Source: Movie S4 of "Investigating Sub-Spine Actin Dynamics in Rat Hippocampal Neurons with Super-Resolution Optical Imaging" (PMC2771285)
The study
The authors express actin fused to the photo-activatable protein EosFP in cultured rat hippocampal neurons and track single actin molecules in dendrites and dendritic spines by PALM-based microscopy.

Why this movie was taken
It is a drug test. The neurons were treated with jasplakinolide (1 µM in the methods), which inhibits actin depolymerization. One greyscale panel. UV light (405 nm) converts a few EosFP-actin molecules at a time to the red form, which is imaged with 532 nm excitation; focused spots are single molecules in actin filaments, while freely diffusing actin monomers blur out. Spots can disappear by photobleaching, and new ones can be activated. By default, images were 400 ms exposures every 2 s; this is not confirmed for this file. Playback is 80 times real time. No clock or scale bar is visible, and the time since drug addition is not stated.

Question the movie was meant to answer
How do single actin molecules in dendrites and spines behave over time after jasplakinolide treatment?

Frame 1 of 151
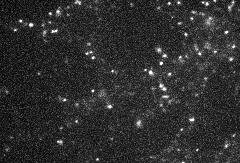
Dendritic spines of hippocampal neurons, the small protrusions that receive most excitatory synapses, are built on actin. In untreated spines, filaments are short and treadmill at very uneven rates [PMC4122166]: subunits join mainly at barbed ends and leave at pointed ends. This study's other spine movies are described as showing single molecules moving both toward and away from the spine tip, so no single rearward stream is expected. Jasplakinolide binds filaments, slows subunit loss from their ends and keeps cofilin from severing them [PMC3281045]. If depolymerization feeds the monomer pool that drives assembly, the drug should slow this movement and keep each actin molecule in place; if other forces, such as myosin, move the filaments, some motion should persist.

In this frame, a sparse set of photoconverted EosFP-actin molecules sits in filaments, each held still enough during the exposure to form a sharp spot. They gather in loose strings and clusters, densest on one side of the field, that probably trace dendrites and their spines, although no cell outline is visible to confirm which is which. Broader, hazier patches among them may be several close molecules, out-of-focus filaments or mobile monomer. A few spots are elongated, more likely close neighbours than movement. The drug is presumably already acting, but one frame shows only where filamentous actin lies; whether it moves or turns over must come from following the same spots.

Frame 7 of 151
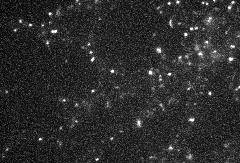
Most of the filament-bound EosFP-actin is holding its place. Many molecules, both in the dense region and in the sparser strings, can be followed through all seven frames with no clear displacement, so their filaments are neither sliding nor releasing them over what is probably about 12 s. This fits jasplakinolide-stabilized filaments but does not yet prove the drug's effect, since slow treadmilling would carry a molecule only a fraction of a spot width in this time.

Other molecules vanish where they sit, while new ones appear and stay fixed, as expected from bleaching and fresh photoconversion, although true release or incorporation would look the same. A few dim and return at the same site, which suggests EosFP blinking rather than unbinding.

A mobile minority persists: streaks, including the curved one now, last a single frame, probably actin moving during the exposure. One elongated spot in the first frame was equally brief, so it too may have been moving rather than being two neighbours.

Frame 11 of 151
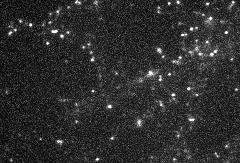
Filaments still hold most of their labelled actin, while a separate mobile pool moves past it. Many molecules in both the dense region and the sparse strings keep their positions, and several newly photoconverted ones, such as the bright spot between these regions, stay where they first appear. One apparent short step is a replacement: a second molecule lit up beside the first, both were visible together, and then the first vanished, probably by bleaching. The filaments therefore show no clear flow over roughly 8 s, which fits stabilization by jasplakinolide but is too short to rule out slow treadmilling.

Diffuse streaks flash for a single frame, including the oblique one now running through a fixed spot. An earlier, roughly parallel streak ran through another fixed spot, which stayed put. These are probably unincorporated actin smeared along narrow neurites as it diffuses during an exposure. Jasplakinolide thus seems to leave some actin mobile, either free monomer or short filament fragments; its total amount cannot be judged from rare photoconverted molecules.

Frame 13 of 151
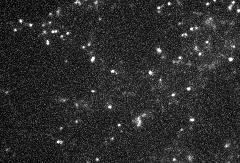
Filaments still hold most of their actin in place over these roughly 4 s, and the changes are mainly in which molecules emit. The fixed molecule crossed by the oblique streak dims as two neighbours briefly light up beside it, then brightens again at the same site once streak and neighbours are gone. An elongated pair nearby also fades and recovers in place. EosFP blinking explains this better than unbinding and exact rebinding. An apparent small hop in the sparse region is again a new molecule beside an older one that stays faintly visible.

A close pair in the dense region disappears and stays dark in the next frame, so bleaching or release are both possible. Mobile actin remains: a broad hazy band crosses the dense region, and a long-lived fuzzy spot now has a short crooked arm, perhaps actin moving through a confined space such as a spine or thin branch. Persistent filament flow is still not evident.

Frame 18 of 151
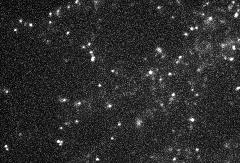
Jasplakinolide-treated filaments still hold their actin in place over what is probably 10 s, while individual molecules switch on and off. In the string between the sparse and dense regions, a site that was lit through frame 12 and nearly dark at frame 13 is bright again by frame 16, closing the gap at its old position while its neighbours hold theirs. EosFP blinking explains this return better than fresh incorporation, and this stretch of filament shows no detectable flow. In the sparse cluster, a close pair goes dark over successive frames and another molecule then dims without moving. Bleaching would explain this, but release cannot be excluded. In the dense region, an apparent sideways hop is again a fixed molecule dimming while a neighbour brightens, then recovering at its own site.

Mobile actin remains. The fuzzy spot stays where it is, but its crooked arm breaks up into haze and faint dots that recur along roughly the same line, supporting the idea of a confined space, perhaps a spine or thin branch. Brief streaks elsewhere, and haze shifting through the dense region, are probably actin not anchored in stable filaments.

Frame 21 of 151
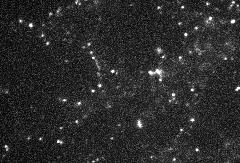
Along a string lying between the sparse and dense regions, mobile actin now outlines what is probably a thin neurite. A narrow curved streak runs from the string's lowest fixed spot toward another fixed molecule farther along, suggesting that an unanchored actin spread along this path during one exposure. The string's own molecules keep their sites, although several flicker, so the filament still shows no clear flow over what is probably 6 s.

The long-lived fuzzy spot brightens, elongates and stays put for two frames. Newly photoconverted molecules in one confined structure, perhaps a spine, would explain this; mobile actin being captured there is also possible.

In the dense region, one molecule becomes elongated and then disappears from its site, while a bright irregular patch appears beside its neighbours. This could be an actin cluster jumping or simply local photoswitching; continuous movement cannot be traced. A nearby molecule goes dark and returns in place, again consistent with blinking.

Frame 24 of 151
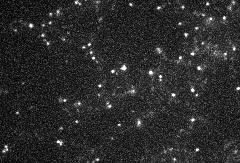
Jasplakinolide-treated filaments still show no clear flow over what is probably 6 s, while unanchored actin keeps flashing through the dendritic region. In the irregular patch of frame 21, one part marks a fixed site: its molecule dims, then returns brightly in place and stays. That favours EosFP blinking there over a jump. The patch's other part vanishes at once and was probably mobile. Just below, a new molecule lights up beside an older one, which dims but holds its site, so the apparent step is a replacement.

Comparable bright patches and smears appear at different sites in successive frames, including a compact one now beside a fixed molecule. They could be different molecules or one moving cluster; sampling is too coarse to connect them.

Along the string, the curved streak is gone. Faint actin stays on its path for two frames, then fades, as if it paused briefly in a thin neurite. The string's molecules keep their places, one going dark and returning. The elongated fuzzy spot dims without shifting.

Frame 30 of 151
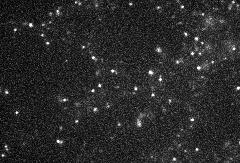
Unanchored actin has run a second time along the same curved path from the string's lowest fixed molecule to the fixed molecule beyond it. The streak returns one frame after frame 24, again for a single exposure, which strengthens the idea that a thin neurite confines mobile actin there. A bright elongated patch then covers part of the string for one frame, and afterward the string's molecules reappear at their own sites. The compact patch of frame 24 is gone by the next frame, while the fixed molecule beside it stays, so that patch was probably mobile too.

Filaments show no clear flow over what is probably 12 s. Beyond the streak's end, two neighbouring sites, both lit earlier, now switch independently: one relights by frame 27, and the other goes dark at frame 29 and returns in place. In a close pair, one member dims as the other brightens, so EosFP switching mimics a step. Several newly lit molecules hold position for two or more frames. The string's middle molecules are now dark, either blinking, bleached or released. The elongated fuzzy spot stays put as a hooked hazy arm forms beside it, perhaps actin spreading within a confined branch.

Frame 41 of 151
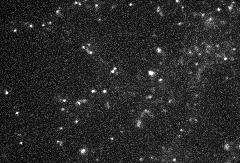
Jasplakinolide-treated filaments still show no clear flow over what is probably 22 s, a longer and stricter test than earlier intervals. The string's middle molecules, dark at frame 30, are lit again by frame 32 where actin sat before, and they persist; EosFP blinking or fresh photoconversion within the same filament explains this better than wholesale release. The string's lowest molecule later goes dark, leaving bleaching or release open. In the close pair below, one member goes dark while the other stays, then the first is lit again at its own site as the second vanishes, another switching event that mimics a step.

Mobile actin reuses part of an earlier route. At frames 31 and 32, streaks again leave the string's lowest molecule along the first part of the curved path. The faint streak now follows a different line, running obliquely from the string's middle toward a pair of fixed molecules to one side, so mobile actin may have more than one way out of the string. The hooked arm beside the fuzzy spot fades, then reforms with much the same curve, strengthening the case for a confined branch. Near the lower edge, bright patches change shape and place between frames, probably unanchored actin, though they cannot be linked into one track.

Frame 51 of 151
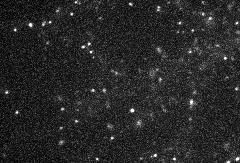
Jasplakinolide-treated filaments again show no detectable flow over what is probably 20 s. Long-lived molecules in separate structures share the same very slight shift, so it is drift of the sample rather than treadmilling. The three string molecules by the recurring streak blink independently and are all lit at their own sites now. Two newly lit molecules, one above this string and one near the dense region, hold still for several frames and then vanish, by bleaching or release.

A new molecule beside the hooked arm, which has faded, persists from frame 43 onward, so some actin there is firmly anchored. In the dense region, one molecule lights below another and the upper goes dark, then returns, so the apparent step is another replacement.

Mobile actin briefly traces a long curved path into the dense region, and a molecule later recurs at one site along it, probably marking a neurite with fixed actin. A bright patch has just appeared; one frame cannot show whether it is anchored.

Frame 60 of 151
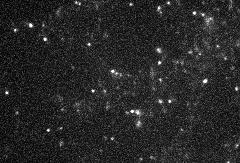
Jasplakinolide-treated filaments keep holding their actin without detectable flow over what is probably 18 s, and newly photoconverted molecules extend the test to fresh sites. In the dense region a bright molecule lights up by frame 55 and stays put, as do one near the elongated fuzzy spot and another along the upper edge. They are more likely newly visible within existing filaments than newly incorporated, but the label cannot tell these apart. A long-lived molecule there dims, recovers, goes dark and returns faintly at its own site, again pointing to EosFP blinking.

The string by the recurring streak falls from three lit molecules to one, while the survivor holds its place; bleaching, blinking or release could explain the losses. Just beyond it, actin reappears at its earlier fixed sites, and faint spots now extend the row.

Unanchored actin persists: the bright patch of frame 51 vanished by frame 53 and was probably mobile, as was an irregular patch beside the new dense-region molecule. A bright neighbour now joins a fixed molecule near the lower centre, but its anchorage is untested.

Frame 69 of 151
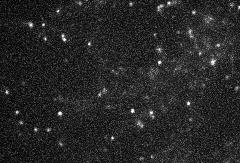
Jasplakinolide-treated filaments still keep their actin at fixed sites over what is probably 18 s, while the set of emitting molecules turns over substantially. A bright molecule at the edge of the dense region goes dark by frame 65, then returns at the same place by frame 66. A molecule in the sparse cluster does the same, and the short row between these regions fades and relights on its earlier sites. Repeated recovery in place favours EosFP blinking over release and exact rebinding.

The bright dense-region molecule first seen by frame 55 disappears by frame 63 without stepping away, so bleaching or release could explain it. Near the lower centre, the bright neighbour seen at frame 60 is gone one frame later and was probably mobile, whereas the older molecule beside it stays. New molecules lit there by frame 66 and at the lower left by frame 65 then hold still.

Some actin remains unanchored or poorly confined: broad haze now crosses the lower-left area. A bright irregular patch has also appeared in the dense region, its anchorage untested.

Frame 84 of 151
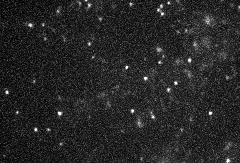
Jasplakinolide-treated filaments still retain actin at fixed sites over what is probably 30 s, the longest interval so far, with no directed flow. At the lower left and lower centre, established molecules keep their places as they dim and recover; one is dark at frame 71 and back at its own site one frame later. In a close pair near the lower centre, the lit member alternates, then both are visible, so EosFP switching again mimics back-and-forth steps.

Two molecules in the row between the sparse and dense regions persist to frame 78, then go dark without stepping away, leaving bleaching, blinking or release possible. The irregular dense-region patch of frame 69 is gone by frame 71, so it may have been mobile. An elongated streak near the row, at frame 77 only, also fits mobile actin.

Several bright molecules now appear in and beside the dense region. One has held its site since frame 79, indicating anchorage; the others remain untested and could be newly photoconverted.

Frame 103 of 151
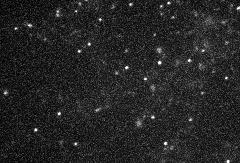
Jasplakinolide-treated filaments still hold actin at fixed sites over what is probably 38 s, the longest test yet, again without directed flow. Several long-lived molecules, including those between the sparse and dense regions, keep their places. Of the bright molecules untested at frame 84, one inside the dense region dims and recovers in place, so it was anchored. Two nearby weaken where they sit and are later lost, while another is gone by frame 87, leaving bleaching, blinking or release possible.

New EosFP-actin keeps revealing other fixed sites. A molecule lit beside an older one by frame 87 persists, as does one near the lower edge from frame 90; the older neighbour fades and relights at its own site. Another site below the dense region relights repeatedly, consistent with blinking or several labelled subunits in one stable filament. A second bright molecule near the lower edge has been lit at one site since frame 101, so it too is probably anchored.

Unanchored actin probably remains: a short elongated streak now appears where no molecule was fixed.

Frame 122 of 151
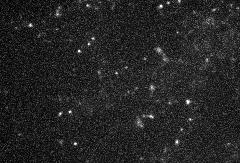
Jasplakinolide-treated filaments still hold actin in place over what is probably 38 s, with no directed flow. The two lower molecules of the string between the sparse and dense regions, and one at the lower left, keep their sites. Below the dense region, a molecule lit by frame 109 goes dark at 119 and is back in place now, consistent with EosFP blinking. In the pair near the field's center, one member dominates at frame 106, the other at 109, then both show, so switching again mimics a hop. A neighbor that lit at the lower left by frame 116 stays put.

The bright lower-edge spot of frame 103 held its site until 114 and flashed there again at 117, so it was anchored. It and several long-held molecules then vanished without stepping away; bleaching could explain this, but release remains possible.

The short streak of frame 103 was gone by 106, and elongated patches in the dense region were equally brief, consistent with mobile actin. Hazy arms now extend from two persistent fuzzy spots, one again hooked, suggesting recurrently occupied, confined branches.

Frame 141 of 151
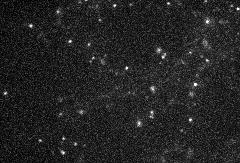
Jasplakinolide-treated filaments still retain actin at fixed sites over what is probably 38 s, with no directed flow. In the string between the sparse and dense regions, the middle molecule stays in place; the lowest is lost by frame 138 without stepping away, so bleaching or release could explain it. At the left edge, an old site that was nearly dark at frames 121–122 relights in place and persists. Molecules newly visible beside the string, in the dense region and at the lower left also hold position. Several dim or go dark and return in place, again favouring EosFP blinking.

Beside the upper fuzzy spot, the brightest actin seems to step sideways in the latest frame. Its destination was already faintly lit at frame 135 and its old site still glows, so two fixed neighbours are more likely.

The hooked arm disappears, recurs at frame 128, then fades, while its end stays occupied by compact spots. Stable filaments probably coexist there with mobile actin. A hazy patch in the dense region at frame 138 is gone now, also consistent with unanchored actin.

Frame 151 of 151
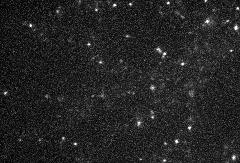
Jasplakinolide-treated filaments end the movie as they began it, with labelled actin at fixed sites and no directed flow over what is probably the last 20 s. Molecules at the left edge and in the sparse strings keep their places, and two of the sparse ones go dark and relight there, as EosFP blinking predicts. A molecule near the lower edge, lit by frame 144, stays put. Long-held dense-region molecules vanish without stepping away, leaving bleaching or release possible. Below them, an apparent short hop is probably a neighbour lighting up, since the old site still glows faintly.

Actin stays mobile too: a bright patch beside the dense region changes shape between frames 143 and 144, then disappears. Nearby, another patch recurs at one site from frame 146, so it is at least confined. Brief streaks flash elsewhere.

Overall, the drug-treated neurons seem to keep a static filament population alongside some mobile actin, which fits blocked depolymerization halting treadmilling. Without untreated cells here, and with switching mimicking turnover, the movie alone cannot prove it.

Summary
In untreated spines, actin joins filaments mainly at barbed ends and leaves at pointed ends; filaments are short and treadmill unevenly [PMC4122166], and this study's other spine movies are described as showing molecules moving in several directions. Jasplakinolide stabilizes filaments and should slow this cycle by blocking subunit loss.

Over 151 frames (about 5 min if images are 2 s apart), filament-bound EosFP-actin stayed at fixed sites without directed flow; tracked molecules shifted by about an eighth of a spot width over 20 frames, mostly positioning noise. Sites in the sparse strings, at the left edge and at the fuzzy spots were still occupied at frame 151, though not necessarily by the same molecules. What changed was mainly which molecules emitted. About two thirds of sites that went dark were lit again within 30 frames, against under a tenth for nearby positions, favouring blinking or several labelled subunits per site; others vanished without stepping away, by bleaching or release. Apparent hops were mostly neighbours switching on and off (frames 11, 30, 84). Visible spots fell from almost 90 per frame to just over 60, so bleaching probably outpaced photoconversion. A slight shift shared by separate structures, going back and forth and clear near frame 51, was sample motion.

Meanwhile, some actin stayed unanchored, flashing as brief streaks (frames 21, 25) and patches to the end.

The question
After jasplakinolide, labelled actin molecules mostly stay where they first appear until they go dark, with no detectable flow in any direction, alongside a mobile minority. The movie answers this partly. Long-held sites across frames 30–41, 84–103 and 103–122 are the best evidence for immobility; the streaks at frames 21, 25 and 151 suggest mobility. The same tracking does reveal flow in the study's melanocyte movie, where molecules clearly stream, though cell type and scale differ.

Four limits remain. There are no untreated neurons here, so the drug's effect is not isolated. Bleaching and blinking mimic release. Blinking shortens tracks, so very slow flow could escape notice. No outlines or scale bar separate spines from dendrites, so the two cannot be compared.

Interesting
Mobile actin repeatedly follows the same curved path beside the string (frames 21, 25, its first part again at 31–32), while a faint streak at frame 41 takes another line; a hooked arm recurs beside a fuzzy spot (frames 13, 30, 41, 122, 128). Thin neurites or spine branches probably confine it. Confidence is moderate; a membrane marker plus faster imaging would test this.

Some actin remains mobile despite stabilization. It could be monomer, short filament fragments or, for compact patches, small moving clusters. That mobile actin exists is fairly certain; its identity is not. Millisecond tracking could give diffusion coefficients, and a polymerization-deficient actin mutant would show how monomer alone behaves.

Three sites, two fuzzy spots and one compact spot in the sparse strings, are lit in all 151 frames, outlasting most single spots. They may be dense, long-lived filament clusters, perhaps in spines, though a long-lived single molecule could explain the compact one. Confidence is low to moderate. Counting molecules in fixed cells, a postsynaptic marker and untreated controls would show whether these clusters are synaptic or drug-induced.

